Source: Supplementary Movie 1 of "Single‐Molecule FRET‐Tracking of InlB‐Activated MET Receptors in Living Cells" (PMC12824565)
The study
The authors add fluorescent InlB, a bacterial ligand of the receptor tyrosine kinase MET, to living human U-2 OS cells and follow single ligand-bound receptors in the plasma membrane, combining single-molecule FRET with particle tracking.

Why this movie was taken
It is an example trajectory for InlB labelled at the same site (T, K280C) with Cy3B (donor) or ATTO 647N (acceptor). Most signal at the basal membrane was first photobleached, followed by 1 min of dark recovery, to leave sparse spots. Imaging is by TIRF at room temperature with 561 nm (donor) excitation only, 40 ms per frame. Left: camera image, apparently donor emission in green and acceptor emission in red (image colours inferred); a circle marks the followed molecule. Right: its x and y position, relative intensities (donor green, acceptor orange) and FRET efficiency E (blue), drawn over time. FRET needs donor and acceptor within about 10 nm. The printed clock runs from 28.00 to 30.24 s. Scale bar 1 µm; pixel 159 nm.

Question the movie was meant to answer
How do the position, donor and acceptor signals and FRET efficiency of one labelled receptor complex behave over time?

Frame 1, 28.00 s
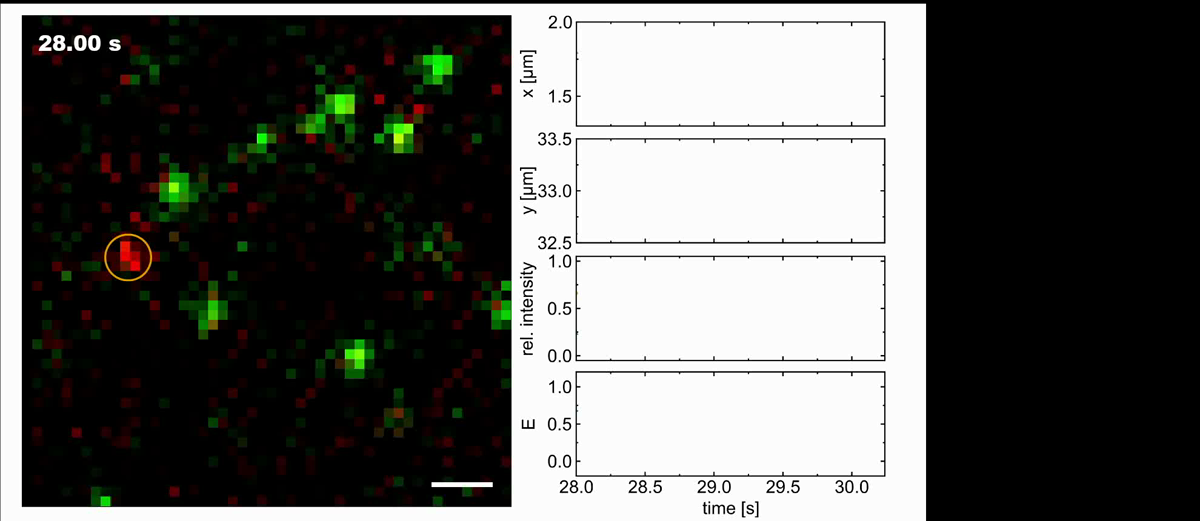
MET is a receptor tyrosine kinase that spans the plasma membrane of these U-2 OS cells. Its natural ligand is HGF, but *Listeria* displays InlB to engage MET and trigger its own uptake. In structural and biochemical work, InlB binds the MET ectodomain and two MET:InlB units pair into a 2:2 complex, bringing the kinase domains together to trans-phosphorylate and recruit signalling and endocytic machinery. Here each InlB carries one dye, so energy transfer from Cy3B to ATTO 647N requires two ligands within about 10 nm, as expected in such a dimer. Tracking the pair asks how it moves in the membrane and whether its geometry holds.

At 28.00 s, the circled complex emits almost entirely through ATTO 647N although only Cy3B is being excited, so it is probably a mixed-label MET dimer in a high-FRET state; weak direct acceptor excitation is a less likely source. Most neighbouring complexes emit mainly from Cy3B. They could be monomeric MET:InlB, donor–donor dimers, or dimers whose acceptor has bleached, so lack of FRET does not show that they are monomers. The sparse spots reflect the prior bleaching, not MET abundance. The traces are still essentially empty, so mobility and stability cannot be judged yet.

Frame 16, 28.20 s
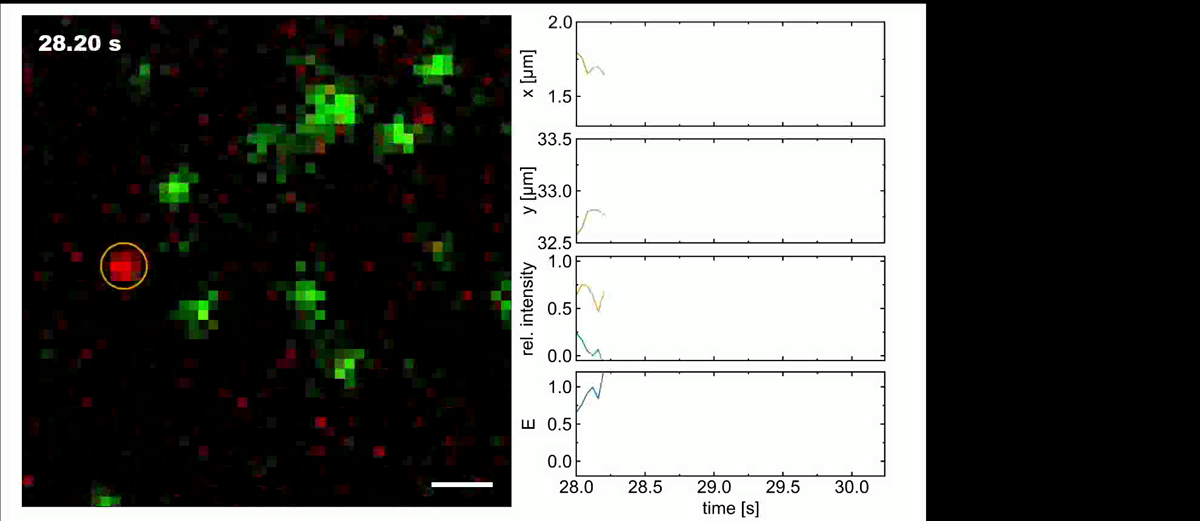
The MET complex keeps its two ligands close together while it moves in the membrane. It shifts roughly 0.25 µm over the first 0.08 s, then stays within several tens of nanometres, close to what localization error alone could give. That fits Brownian motion in a crowded membrane; a brief hold by the cortical actin or a clathrin site is possible, but so few steps cannot show confinement.

Cy3B emission falls toward background while ATTO 647N remains the main emitter, so energy transfer persists. The trace corrects my first note: E began near 0.65, with some donor emission remaining, rather than almost complete transfer. Its climb to about 1 could reflect a tighter dimer or dye reorientation, but ATTO 647N does not brighten to match: it falls from about 0.75 to under 0.5 at 28.16 s, with Cy3B still near zero, and then recovers to about 0.65. Total light from the pair therefore fluctuates, which photon noise or acceptor brightness changes explain better than a change in spacing. The last value, above 1, is unphysical and comes from a slightly negative background-corrected donor signal.

Nearby, a Cy3B-labelled spot appears from 28.16 s where none was evident, perhaps through fresh InlB binding or a dye leaving a dark state.

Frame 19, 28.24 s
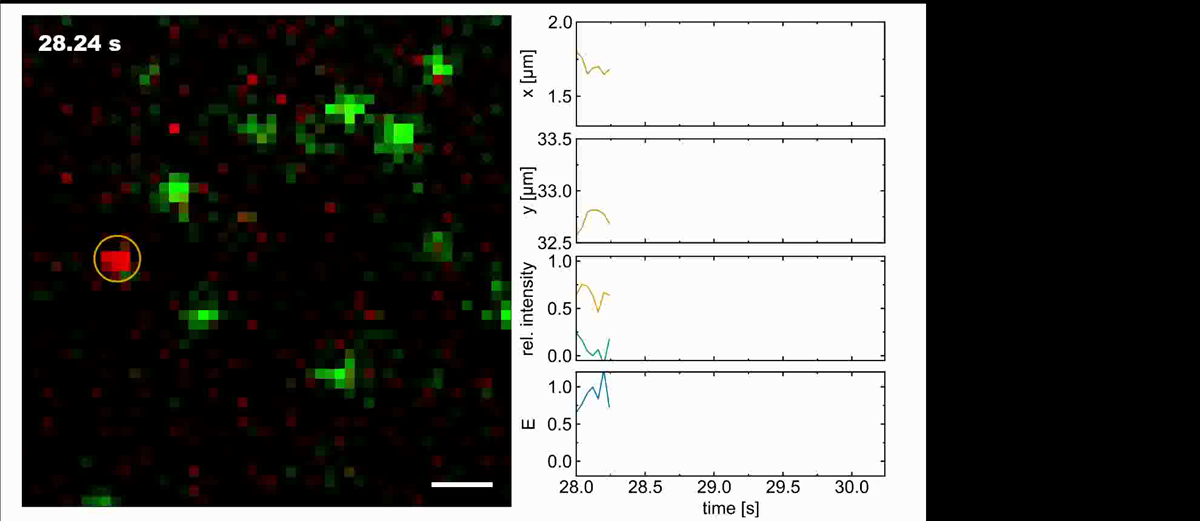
The MET complex keeps its donor and acceptor ligands close together, and its apparent tightening has not lasted. E drops back to about 0.7, near its starting value. Cy3B recovers from background to just under 0.2, but ATTO 647N barely changes, at about 0.65. If the two ligands had moved apart, acceptor emission should have fallen as donor emission rose. This pattern weakens my earlier suggestion of a tighter dimer; photon noise around one high-FRET arrangement is the simpler explanation, although brief dye reorientation remains possible.

The complex also steps roughly 0.1 µm, mainly along y, after its near-stationary stretch. This argues against a lasting hold by actin or a clathrin site, and fits continued diffusion of the receptors as a unit.

Elsewhere, the Cy3B-labelled spot that appeared at 28.16 s is already gone, having shone for only two exposures. So short a visit fits a blinking dye or InlB touching down briefly or passing quickly better than the start of a lasting MET:InlB complex.

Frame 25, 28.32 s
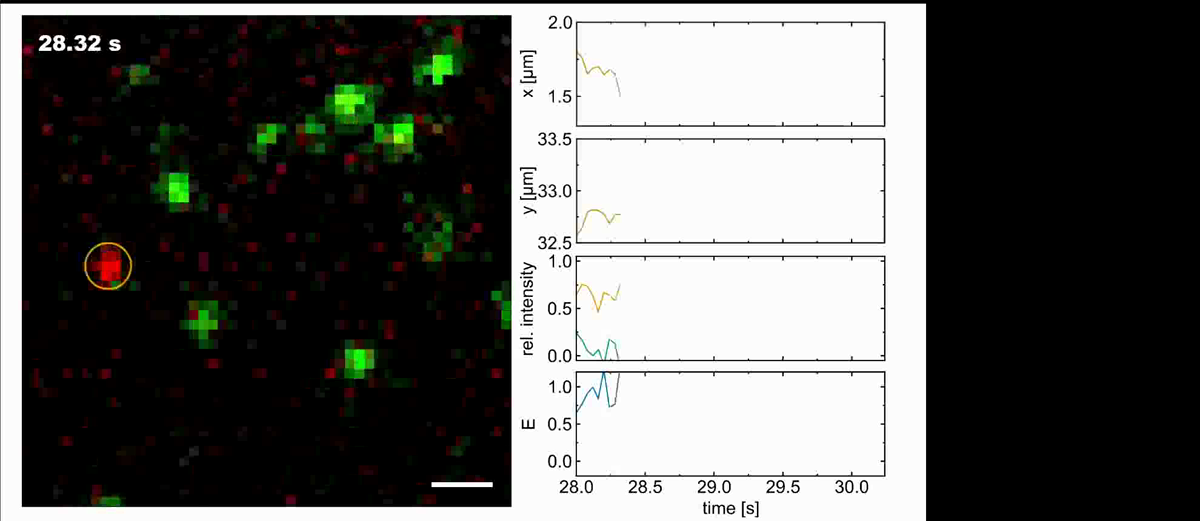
The MET complex keeps diffusing with its donor- and acceptor-labelled ligands still close together. It moves about 0.09 µm back along y, then takes a longer step of about 0.15 µm, mainly along x, in one 40 ms frame. That takes it out of the small area it had occupied since 28.08 s, further weakening the idea of a lasting hold by actin or a clathrin site. Random steps of uneven length are expected of a receptor in fluid membrane.

Energy transfer survives the move: E stays near 0.75, then rises above the physical limit of 1 as Cy3B drops below background. This time ATTO 647N brightens, from about 0.6 to 0.75, as Cy3B falls. That is the pattern a real increase in transfer would give, but one noisy frame cannot establish tightening.

Nearby, one Cy3B-labelled complex shifts roughly 0.4 µm over the same 0.08 s while another barely moves. Different tethering could explain this, but so could chance.

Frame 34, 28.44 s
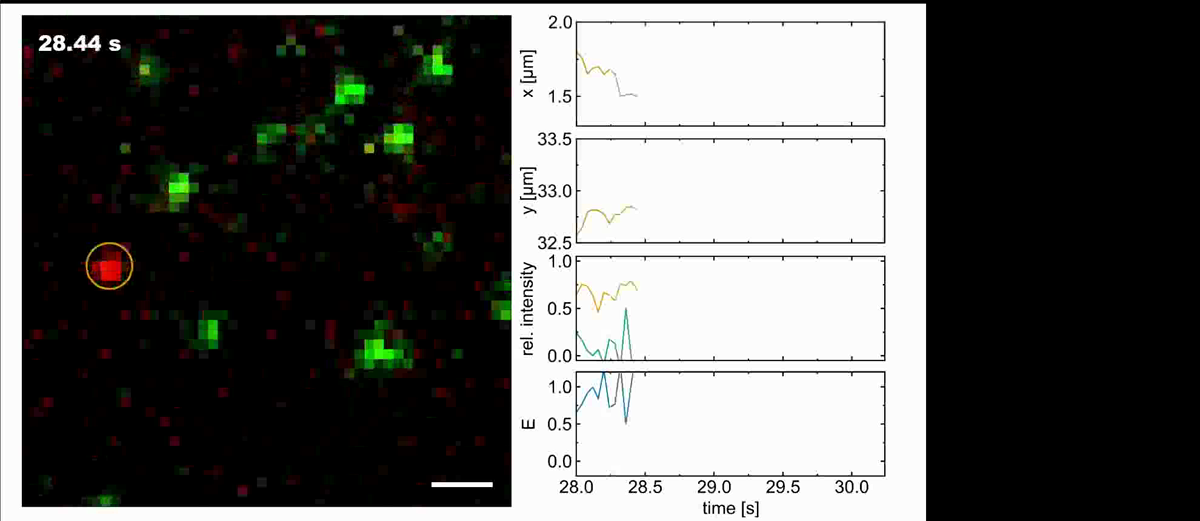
The MET complex stays intact and slows after its long step, with its two ligands still close enough for efficient transfer. From 28.32 to 28.44 s its x position hardly changes while y drifts by about 0.08 µm, within what Brownian motion plus localization error could give.

At 28.36 s Cy3B jumps to about 0.5 and E falls to about 0.5, but one frame later Cy3B is back near background and E is again around 1. A dimer opening should dim ATTO 647N, yet it stays near 0.75 throughout. Total emission therefore rose, so extra donor light is more likely than ligand separation: noise, or perhaps a briefly overlapping Cy3B-labelled complex. ATTO 647N's steadiness also weakens my previous reading of its rise at 28.32 s as increased transfer.

One Cy3B-labelled neighbour shifts by roughly 0.4 µm and looks spread out at 28.44 s, perhaps from movement within the exposure, while another remains nearly in place. Mobility may differ among complexes, but these tracks are too short to show it.

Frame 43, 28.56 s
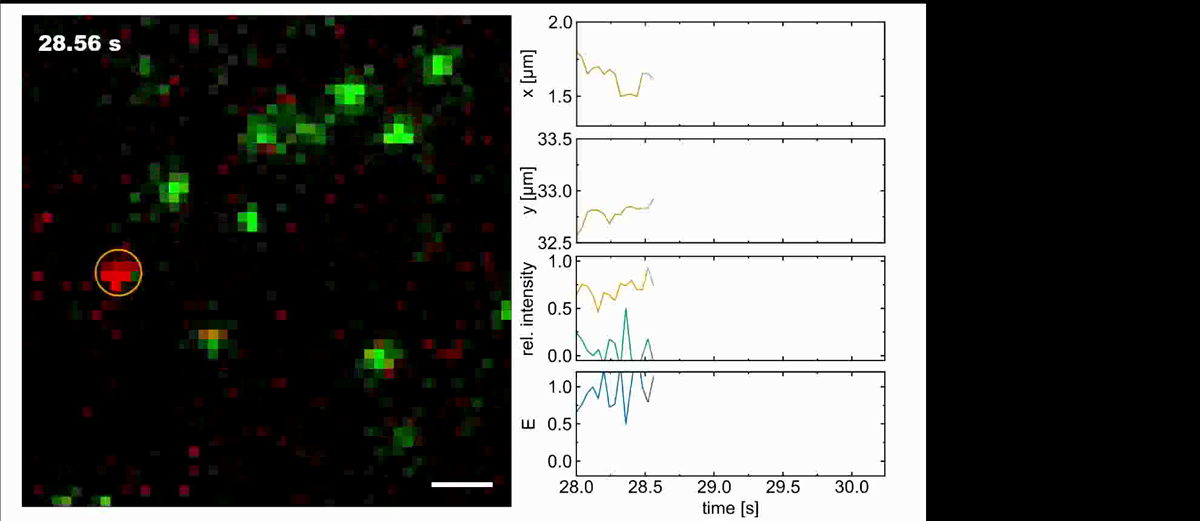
The MET complex remains an intact high-FRET pair and diffuses back toward where it was before its long step. At 28.48 s it jumps about 0.15 µm along x, nearly cancelling its earlier displacement, then drifts about 0.09 µm along y by 28.56 s. Such a reversal could mean it is exploring a small membrane compartment bounded by cortical actin, but a random walk also often doubles back.

At 28.52 s ATTO 647N rises from about 0.7 to 0.9 while Cy3B also climbs to nearly 0.2. A change in ligand spacing should drive the dyes in opposite directions, so the dip in E to about 0.8 probably reflects photon noise; one frame later E is above 1 again.

Below it, one Cy3B-labelled complex dims and shows mixed donor and acceptor signal at 28.56 s. An acceptor leaving a dark state or a newly formed pair could do this, but one frame could be noise. A separate Cy3B spot also appears at 28.56 s, through binding or dye recovery.

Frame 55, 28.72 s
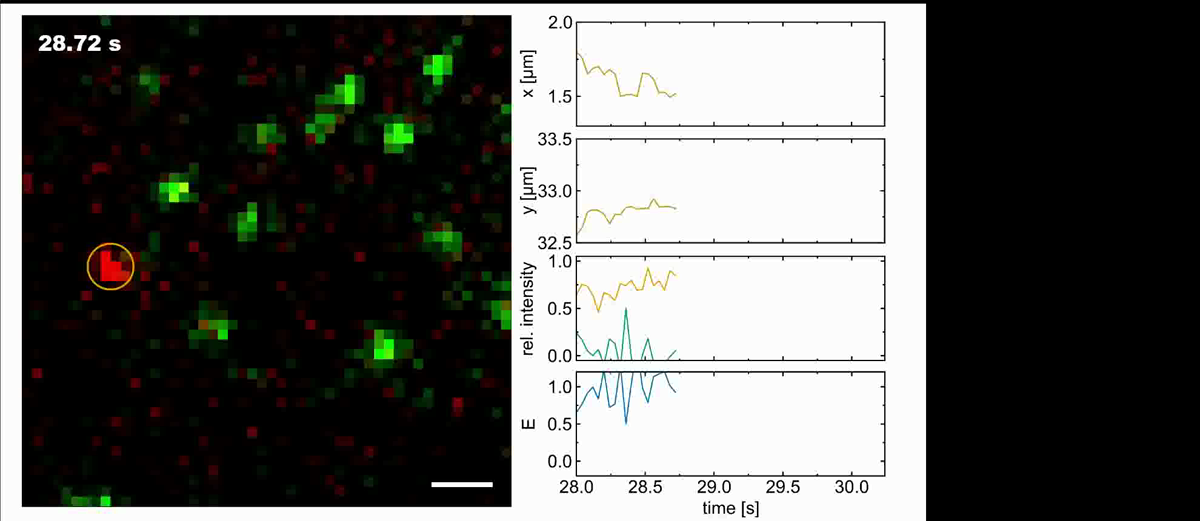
The MET complex returns to a patch of membrane it visited earlier, still as one high-FRET pair. It moves about 0.1 µm from 28.56 to 28.60 s, then stays within roughly 0.05 µm, near x 1.5 µm and y 32.85 µm, where it also paused at 28.32–28.44 s. A second pause there modestly revives the idea of a weak trap or actin-bounded compartment, but chance revisiting remains possible.

ATTO 647N fluctuates between about 0.7 and 0.9 while Cy3B stays near or below background. E eases from above 1 to about 0.9, within the earlier noise, so the two ligands show no sign of separating.

The neighbour with mixed signal is mainly Cy3B-emitting again by 28.60 s, weakening my suggestion of a newly formed pair. Near the top, a diffuse Cy3B-labelled complex approaches a brighter one, and by 28.72 s they nearly touch. Their images merge at distances far beyond FRET range, and two donors would give no FRET, so this does not show dimerization.

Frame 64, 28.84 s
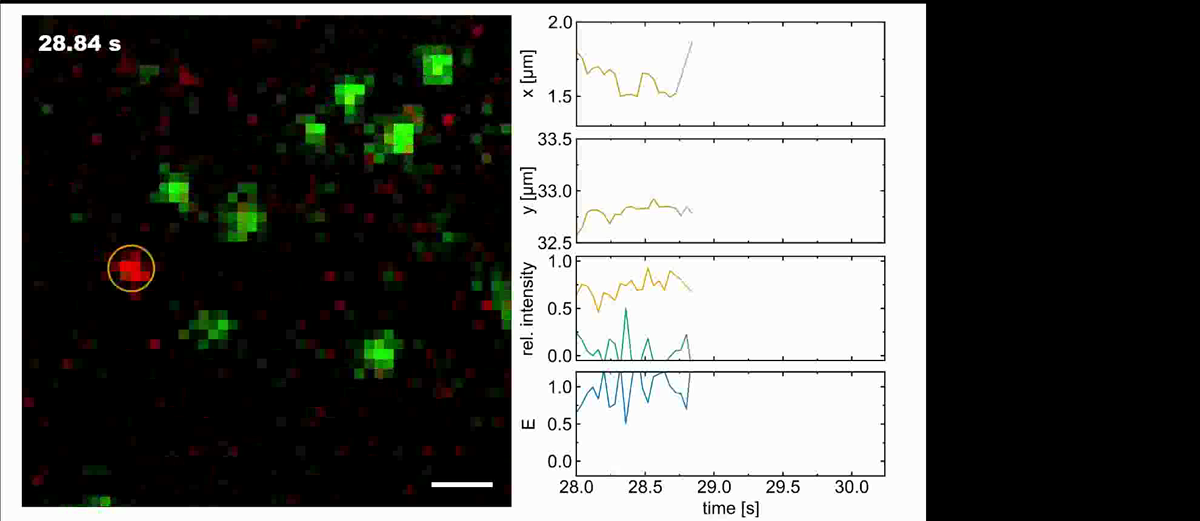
The MET complex breaks out of the patch it had been revisiting, and its two ligands travel together. It takes three steps of similar size, about 0.12 µm each, in the same direction along x, from 1.5 to nearly 1.9 µm by 28.84 s, while y wavers by less than 0.1 µm. This carries it beyond all the x positions reached so far, so any trap or actin-bounded compartment suggested earlier was at most weak or brief. Three aligned steps do not require active transport; free diffusion readily produces such runs.

ATTO 647N declines from about 0.85 to 0.7. Cy3B rises to about 0.2 at 28.80 s, lowering E to about 0.7, but then falls below background as ATTO 647N keeps dimming, and E exceeds 1 again. A lasting separation should have kept Cy3B bright, so noise remains the simpler reading.

Near the top, the Cy3B-labelled complexes that nearly touched are distinct again, so there is no sign of stable association. A neighbouring Cy3B spot disappears between 28.80 and 28.84 s, probably by bleaching or blinking.

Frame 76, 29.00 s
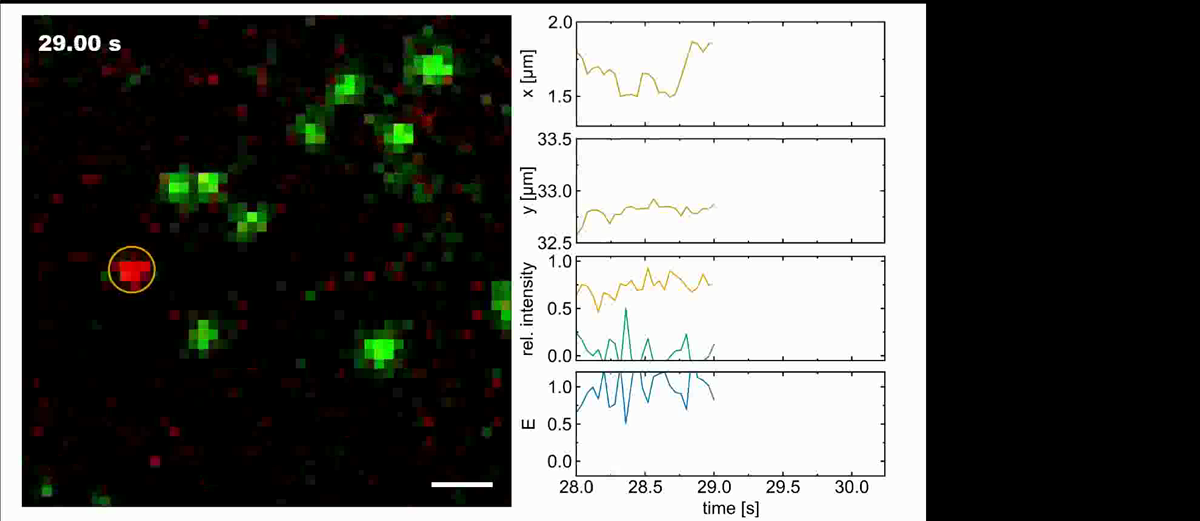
The MET complex settles at its new position after the run along x, and its two ligands remain a high-FRET pair. From 28.84 to 29.00 s x stays within about 0.07 µm, near 1.8–1.87 µm, while y drifts up by less than 0.1 µm. Run and pause alternate as they would in a random walk. This is a different site from the one it paused at before, so pausing no longer points to one particular trap, although brief contacts with actin or other proteins remain possible.

ATTO 647N peaks near 0.85 at 28.92 s, then returns to about 0.75. Cy3B stays at or below background until 29.00 s, when it reaches about 0.1 and E falls to about 0.8. ATTO 647N does not drop with it, so the ligands are probably not separating.

A Cy3B-labelled spot appears about 0.4–0.5 µm from a neighbour at 28.92 s, nearly vanishes at 28.96 s and is back at 29.00 s. Dye blinking explains this better than repeated InlB binding.

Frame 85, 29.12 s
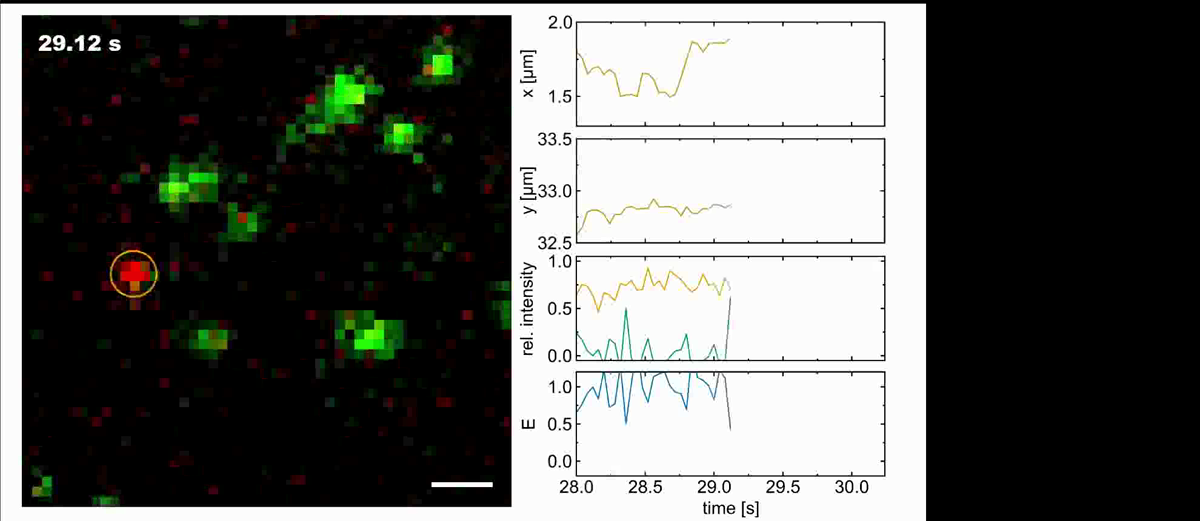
The MET complex stays almost stationary, but its energy transfer abruptly weakens in the latest exposure. From 29.00 to 29.12 s x moves only about 0.03 µm and y even less, within localization error, so the pause continues and a passing contact with actin or another protein remains possible.

Cy3B stays below background until 29.08 s, then jumps to about 0.6, its highest value yet, and E falls to roughly 0.4. ATTO 647N drops only from about 0.8 to 0.7, within its usual fluctuations. The two ligands separating fully should have cost the acceptor most of its light, so extra donor photons, as probably at 28.36 s, fit better. A brief change in spacing or dye orientation cannot be excluded; a real opening should last into the next exposures.

Near the top, two Cy3B-labelled complexes about 0.9 µm apart become one broad, bright patch with a faint tail at 29.12 s, and the light from that area rises about 1.7-fold. Two complexes drifting into overlap would not add light, so another Cy3B-labelled InlB probably passed through or lit up there for one exposure; this does not show dimerization.

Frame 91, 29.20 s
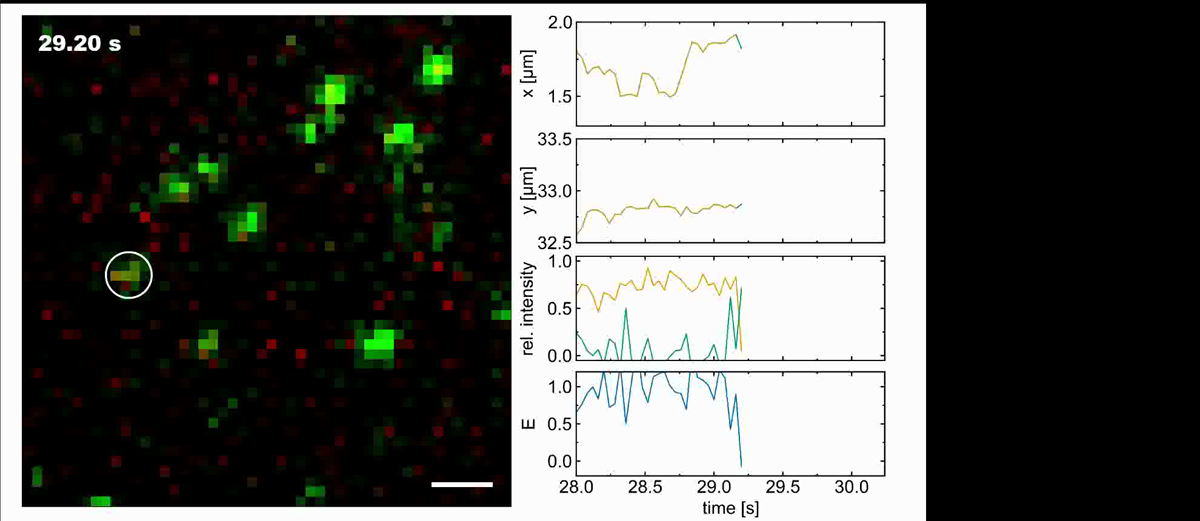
The MET complex abruptly loses energy transfer, most likely because the ATTO 647N on one InlB has bleached or gone dark. The dip at 29.12 s did not last: at 29.16 s Cy3B is back near 0.1 and E near 0.9, so that was not a lasting opening. By 29.20 s, ATTO 647N drops from about 0.85 to 0.05 while Cy3B rises to about 0.7, taking E to around zero. Unlike the earlier fluctuations, the two dyes now switch in opposite directions. Recovery of the donor argues that the earlier acceptor light came from FRET, and the single step suggests one active acceptor.

The Cy3B-labelled ligand remains nearby, moving only about 0.1 µm, so it has not left the membrane. Dimer separation could look identical: diffusion can exceed 10 nm within one exposure, and a departed acceptor would be nearly invisible under donor-only excitation. Return of FRET would favour blinking or re-pairing over bleaching.

Near the top, the two overlapping Cy3B-labelled complexes are distinguishable again, arguing against stable association.

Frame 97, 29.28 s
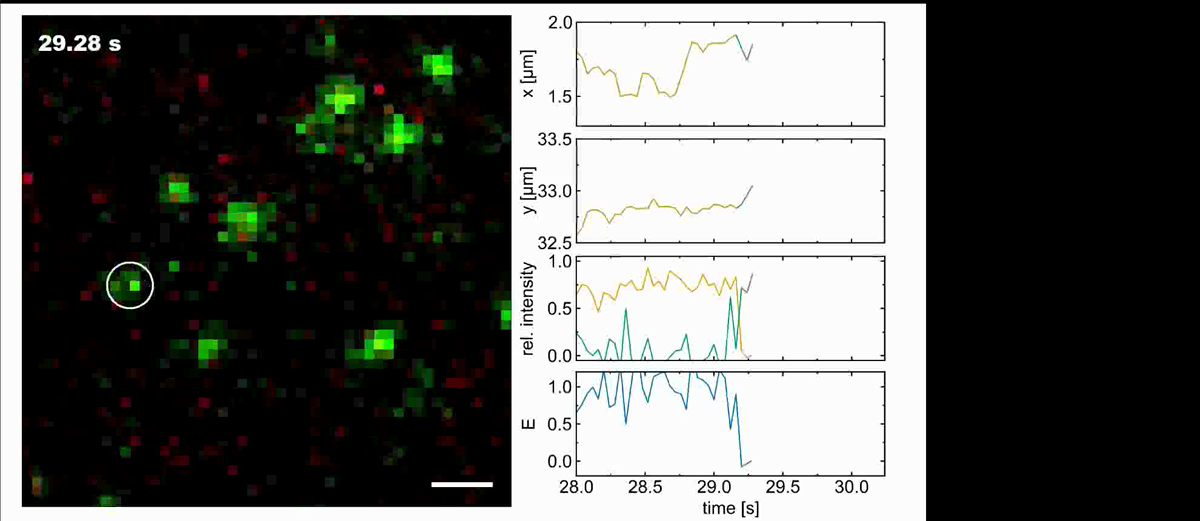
The InlB-bound complex stays in its donor-only state, so the loss of FRET at 29.20 s was not a one-frame fluctuation. ATTO 647N remains near background through 29.24 and 29.28 s, while Cy3B holds at about 0.7 and then nearly 0.9, and E stays around zero. Cy3B now gives about as much light as ATTO 647N did before, as expected if a still-active donor has lost its energy acceptor. Acceptor bleaching therefore gains support, but a dark state lasting over 0.1 s or separation of the two ligands would look the same.

The donor-labelled ligand keeps diffusing: it takes two steps of about 0.13 µm, ending the pause and reaching about 33.05 µm in y, beyond its earlier range. Steps this large occurred while FRET was present, so they do not reveal whether the dimer came apart.

Nearby, one of two adjacent Cy3B-labelled spots, the one first seen at 28.92 s, is gone by 29.24 s. Its neighbour does not brighten, so the spot was lost through dye bleaching, a dark state or departure of its InlB, not by merging with the other.

